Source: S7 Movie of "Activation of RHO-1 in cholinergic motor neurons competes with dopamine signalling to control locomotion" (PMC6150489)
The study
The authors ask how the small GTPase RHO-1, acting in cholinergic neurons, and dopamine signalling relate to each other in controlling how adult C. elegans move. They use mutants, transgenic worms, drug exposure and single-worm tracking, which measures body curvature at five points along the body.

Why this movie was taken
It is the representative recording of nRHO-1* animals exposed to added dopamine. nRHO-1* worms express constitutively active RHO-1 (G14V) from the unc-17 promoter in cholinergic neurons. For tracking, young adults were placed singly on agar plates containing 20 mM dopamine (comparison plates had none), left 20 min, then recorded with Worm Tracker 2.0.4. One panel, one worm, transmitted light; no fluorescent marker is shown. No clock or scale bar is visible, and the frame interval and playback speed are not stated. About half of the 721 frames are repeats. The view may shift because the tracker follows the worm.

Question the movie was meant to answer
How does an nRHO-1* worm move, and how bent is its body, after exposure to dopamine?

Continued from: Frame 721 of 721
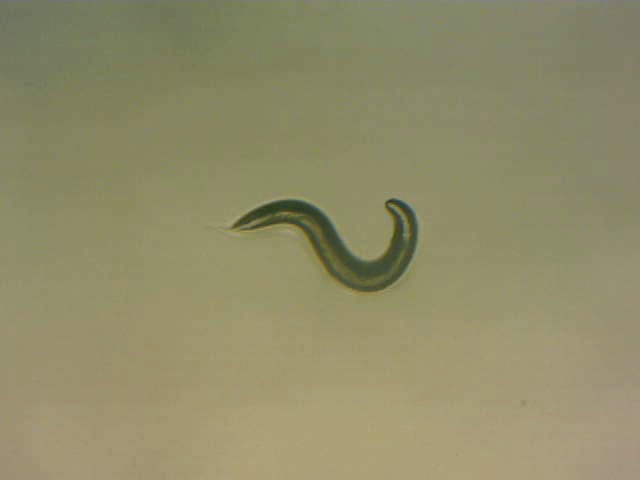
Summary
An adult worm crawls when cholinergic motor neurons contract body-wall muscle on one side while GABAergic neurons relax the other, sending bends along the trunk. A-type cells probably drive backing here and B-type cells forward crawling. Active RHO-1 is expected to raise acetylcholine release, and added dopamine to lower it, largely through DOP-3 (PMC3357403).

After about 20 minutes on dopamine, this worm alternated between short runs and five reversals. It backed up from the start until about frame 105, then again at about 185–249, 309–377, 529–569 and 649–705, each time resuming forward crawling. Each reversal covered a tenth to a quarter of a body length. In all it threaded about 1.5 body lengths forward and 0.9 backward. The longest run, from about 377, carried the head through successive side-to-side bends, slowed almost to a stop after about 480 and ended in the fourth reversal. Near-stops occurred around direction changes, but none lasted. Whole-body jumps at 441, 443 and 523 were probably tracker movements.

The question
After dopamine, this nRHO-1* worm moves in coordinated but frequently interrupted bouts, forward and backward, and is not paralysed. Its bends are moderate (frames 1, 441), flatten along the trunk during the slow phase (521–523), and are deepest around reversals and restarts (345, 721). It never coils on itself. The sequences 401–467 and 523–589 show the wave travelling and switching direction.

The paper's other movies give a comparison, one worm each. Its nRHO-1* worm, presumably without added dopamine, is tightly coiled or touching itself in most frames (loops close in about 78%), so its bends are far deeper. The wild-type worm is somewhat less bent than this one (mean curvature 4.1 against 4.7 radians per body length) and advances about twice as far per frame, if recording rates match. This suggests that dopamine counteracts the exaggerated bending caused by active RHO-1, rather than RHO-1 overriding dopamine. The nRHO-1*;dat-1 worm, which cannot take dopamine back up, also makes open, though deeper, bends (5.5). Imaging conditions differ and single worms vary, so this needs curvature averaged over several animals, including wild type on dopamine. Slow travel alone does not show a dopamine effect, since active RHO-1 in acetylcholine neurons slows worms by itself (PMC5592925). True speed cannot be stated without timing and scale.

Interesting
1. As backing fades, the head curls into the bend behind it before the tail withdraws, at restarts near frames 105, 249, 377, 569 and 705. The later swing to the other side comes with the forward thrust. Head motor neurons may set the new path before B-type cells take over the trunk. The order is fairly certain, the mechanism a guess. Calcium imaging of SMD, RMD, A- and B-type cells, with SMD or RMD silencing, would test it.

2. Trunk bends tightened during several reversals and often opened during forward crawling, although an anterior bend deepened at 589–615. A-type cells may gain more from active RHO-1, or dopamine may weaken B-type output more. A simpler explanation is that a bend is deepest when it lies just ahead of mid-body. I am moderately sure of the pattern, not its cause. Scoring curvature by direction and body position, with RHO-1 activated in each class separately, would test this.

3. Forward runs were short, and stalls with a hooked head preceded reversals (185, 305, 529, 649). Command circuits may be unstable, or this may be ordinary exploration. DOP-3 also acts in premotor interneurons (PMC5638609), so dopamine could affect switching as well as muscle drive. Confidence is low from one worm. Reversal rates across genotypes and doses, including *dop-3* mutants, would help.

